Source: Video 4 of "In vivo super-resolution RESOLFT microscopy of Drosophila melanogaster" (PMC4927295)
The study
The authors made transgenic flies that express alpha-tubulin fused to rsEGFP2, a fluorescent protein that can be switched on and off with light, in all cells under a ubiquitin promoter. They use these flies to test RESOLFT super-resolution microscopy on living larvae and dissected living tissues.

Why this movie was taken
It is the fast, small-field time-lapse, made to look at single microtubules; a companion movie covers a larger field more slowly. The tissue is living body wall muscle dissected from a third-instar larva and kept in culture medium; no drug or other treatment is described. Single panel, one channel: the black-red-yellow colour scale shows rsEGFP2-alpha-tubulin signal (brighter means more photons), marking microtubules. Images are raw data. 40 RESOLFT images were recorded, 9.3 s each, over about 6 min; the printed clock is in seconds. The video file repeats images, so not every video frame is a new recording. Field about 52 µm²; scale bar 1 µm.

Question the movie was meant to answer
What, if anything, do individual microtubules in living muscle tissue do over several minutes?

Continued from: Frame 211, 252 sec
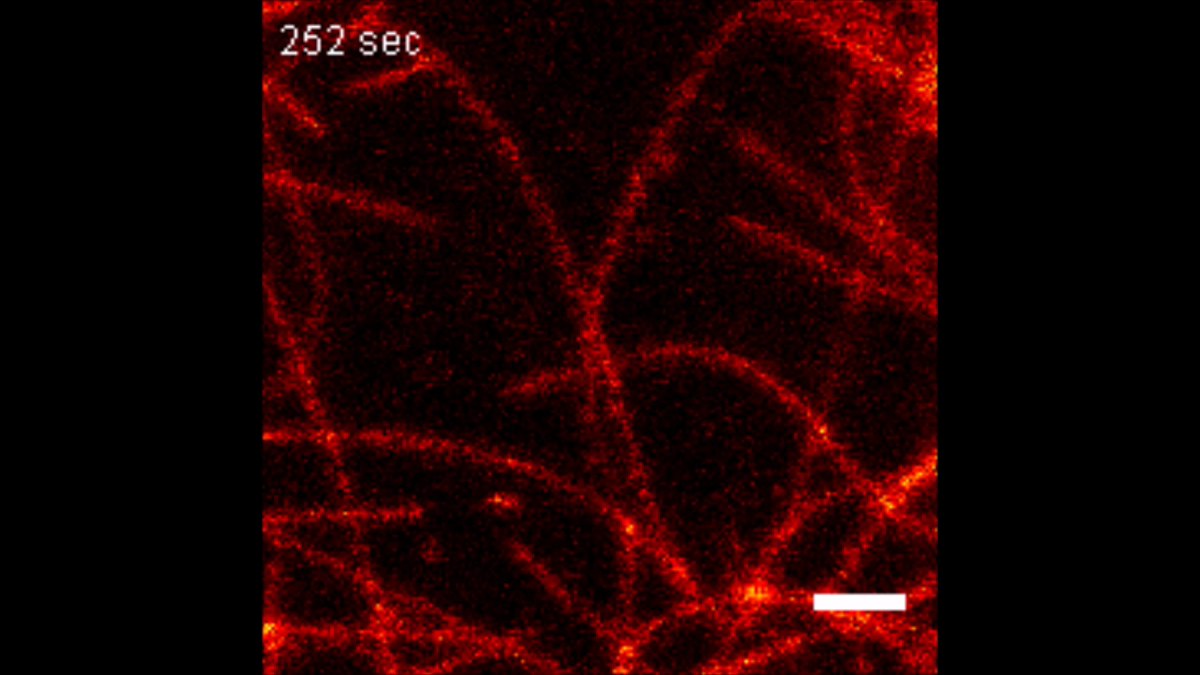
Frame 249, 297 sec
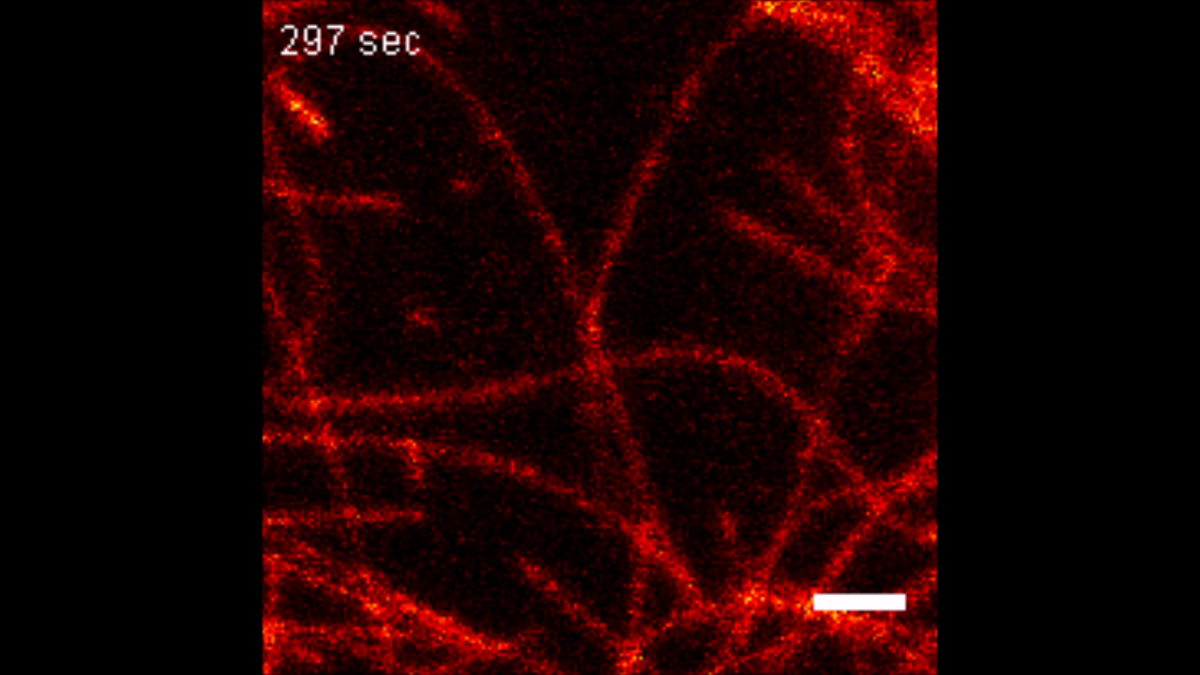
The central microtubule completes its third recovery. It polymerises steadily from the V's crossing at about 2.5 to 4 µm/min, meets the left-hand filaments by 288 s and reaches the field edge by 297 s. Its older length stays put, so tubulin is added at the same end that collapsed before.

Short microtubules keep turning over. One below the lower arc grows mainly from its left end to nearly 1 µm, slowing as it does, then disappears between 288 and 297 s. The new upper-arc branch is already gone by 261 s. The remnant on the V's right arm regrows to about 1 µm by 270 s from a nearly fixed upper end, then shrinks away by 288 s, suggesting rescue of an attached stub or renewed nucleation there.

At the upper left, a short filament vanishes by 270 s; another appears at almost the same place by 279 s and lengthens at roughly 2 µm/min. This may be a local seed, though re-entry into focus is possible. Another short polymer emerges from the lower arc. The long arcs persist throughout.

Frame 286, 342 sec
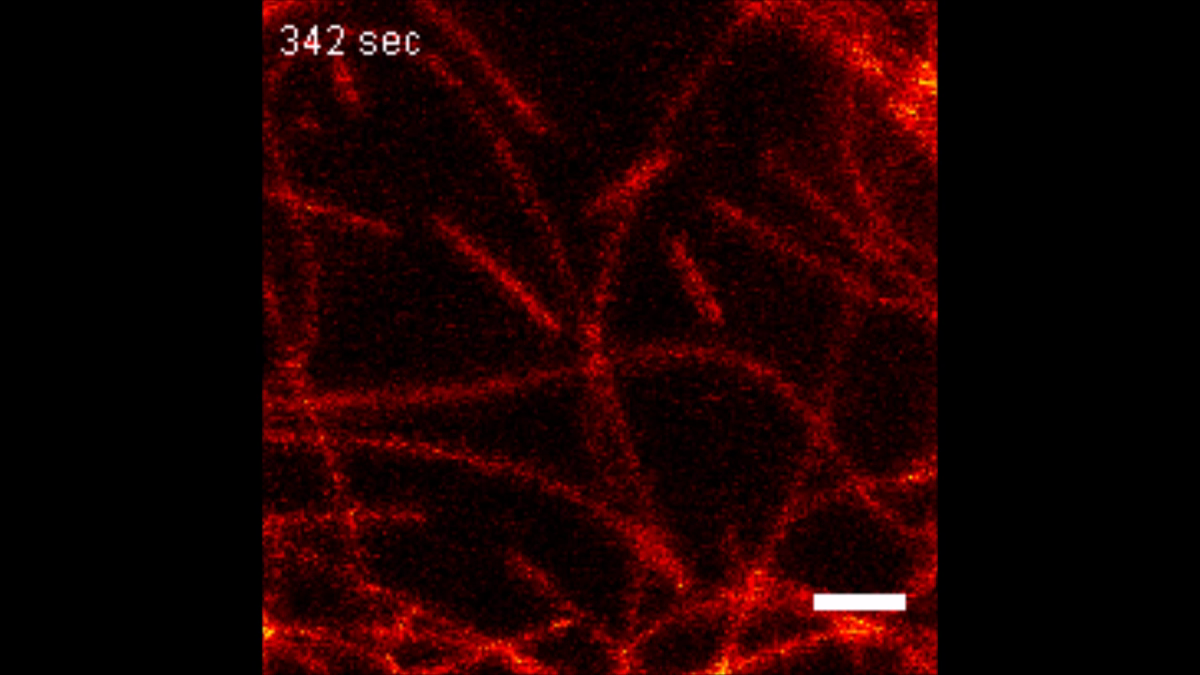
The muscle now seeds and grows several new microtubules into the open spaces of the network. To the left of the V, a small tubulin spot at 306 s becomes a filament of nearly 2 µm by 342 s, growing at about 3 µm/min toward the crossing while its near end stays put. A one-ended start from a spot fits nucleation at an anchored site, perhaps with a capped minus end. Two more polymers appear at 333 s and reach about 1 µm by 342 s, mainly from one end: one across the V's right arm, the other in the gap to the right of that arm. The second has its fixed lower end where the right-hand microtubule of 90 s began, which again suggests a reusable site. A further microtubule enters from the field edge and grows alongside the V's left arm at about 3 µm/min, stalling by 333 to 342 s. All the long filaments have dimmed to about half their starting brightness, as bleaching would cause, and the V's arms do not fade further in this interval, so a focus shift is not needed to explain these arrivals.

Survival still varies. The short filament neighbouring the growing spot reaches about 0.7 µm, then is lost by 333 s. The lower-arc branch extends to almost 1 µm and vanishes by 324 s, as does the bright upper-left filament. The central microtubule, recovered from three catastrophes, still reaches the field edge.

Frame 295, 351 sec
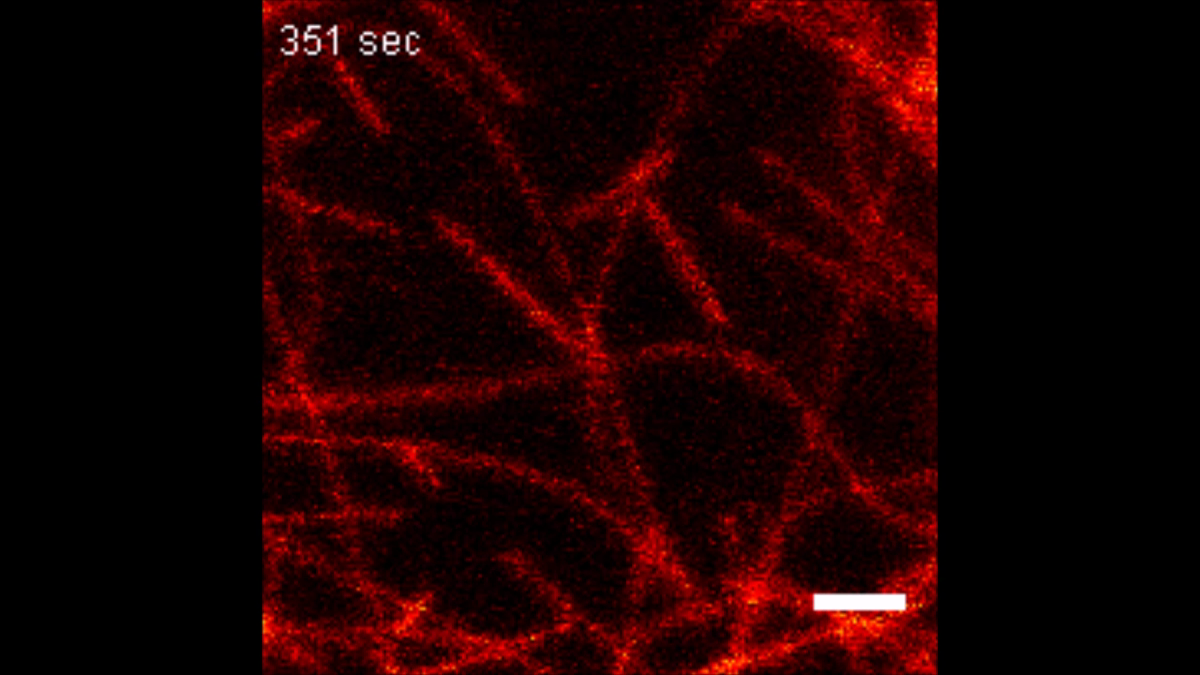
Growth dominates this last interval, and each of the three recently appeared microtubules extends from one end. The filament left of the V adds about 0.5 µm and reaches the crossing, while its far end stays put. The one in the gap to the right of the V lengthens at nearly 4 µm/min from its upper end and meets the right arm; its lower end is almost fixed. The polymer across that arm advances more slowly, toward the left arm. This asymmetry fits GTP-tubulin adding at a plus end with the other end capped or anchored, rather than transport or a focus change.

A new filament beneath the upper arc, first seen at 342 s, also grows, and a 0.6 µm branch appears beside the lower arc where earlier branches arose, by nucleation or entry into focus. The microtubule running beside the V's left arm instead withdraws by about 0.4 µm, so shrinkage continues locally.

Over six minutes, then, this living muscle keeps long arcs and a central microtubule that has recovered repeatedly, while individual ends grow, collapse and sometimes recover. That probably lets the muscle remodel its tracks without dismantling the network.

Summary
Microtubules here are tubulin polymers whose ends switch individually between growth and collapse, within a framework of longer-lived filaments. The central microtubule lost its left part by 27 s, partly regrew by 54 s, collapsed again by 63 s and reached the field edge by 126 s. It collapsed a third time by 189 s, was rescued near the V's crossing, and had recovered by 297 s. Growth mostly ran at 2 to 5 µm/min, and fast shrinkage at about 8 to 13 µm/min or more. This fits GTP-tubulin caps being lost and re-formed, though caps are not visible. An apparently antiparallel companion grew alongside the curved filament by 162 s, on its own straighter path, then disappeared by 180 s. Short microtubules appeared, several times at the same places, extended mainly from one end and often vanished completely, as by 252 s; new ones filled the gaps by 351 s. The long arcs persisted, so the muscle probably remodels its tracks without losing its framework.

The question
Individual microtubules grow, pause, shrink and are sometimes rescued; some also bend or pivot. The movie answers this clearly for the central microtubule: compare 0, 99, 180, 252 and 351 s, with collapses by 18–27, 63 and 189 s. Fixed older lengths and sharp neighbours favour end polymerisation and depolymerisation over sliding or focus change. New filaments keep a similar brightness throughout while the V's left arm falls to about half, so the ratio between them rises from about 1.2 at 54 s to about 2 at 351 s, as expected if new polymer contains fresh, less bleached tubulin; depth may add to this. The answer is only partial for causes: polarity, nucleation and severing are not marked, short filaments may change focus, and 9 s sampling misses brief switches. One small field cannot give muscle-wide rates.

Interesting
1. The first two collapses of the central microtubule left stubs ending within about 0.1 µm of the same point, in open cytoplasm over 1 µm from the V's crossing; only the third rescue was near the crossing. It then regrew along a new path, meeting the field edge over 1 µm from its 180 s course. In vitro, islands of GTP-like tubulin promote rescue [PMC3260198] and CLASP aids rescue along the lattice [PMC7280784], so a lattice patch could mark the first point, but 9 s sampling may miss the true turning points. Confidence: high for the new path, low for a preferred rescue site. Test: map many rescues at faster sampling, with labelled CLASP.

2. Short microtubules repeatedly arose at a few fixed places: beside the V's right arm (36 and 171 s), lower in the gap to its right (90 and 333 s), on the lower arc (162, 234, 288 and 351 s) and at the upper left (several times), usually with one end nearly fixed. This could mark anchored nucleation or a retained seed. In mouse muscle fibres, static Golgi elements nucleate microtubules [PMC6759837]; whether fly muscle does this is not shown here. Confidence: moderate for recurrence, low for cause, given focus. Test: image gamma-tubulin, Golgi, augmin and EB1 in three dimensions; deplete each nucleator.

3. The companion followed the curved filament for about 2 µm, yet ran straighter and about 0.2 µm away until the bend, and its loss moved the arc by only about 0.1 µm (144–189 s). Growing tips may thus be guided by neighbours without tight bundling or load sharing. Confidence: high for separate paths, low for guidance. Test: image both at higher resolution with candidate crosslinkers labelled, or laser-cut the companion and measure curvature.

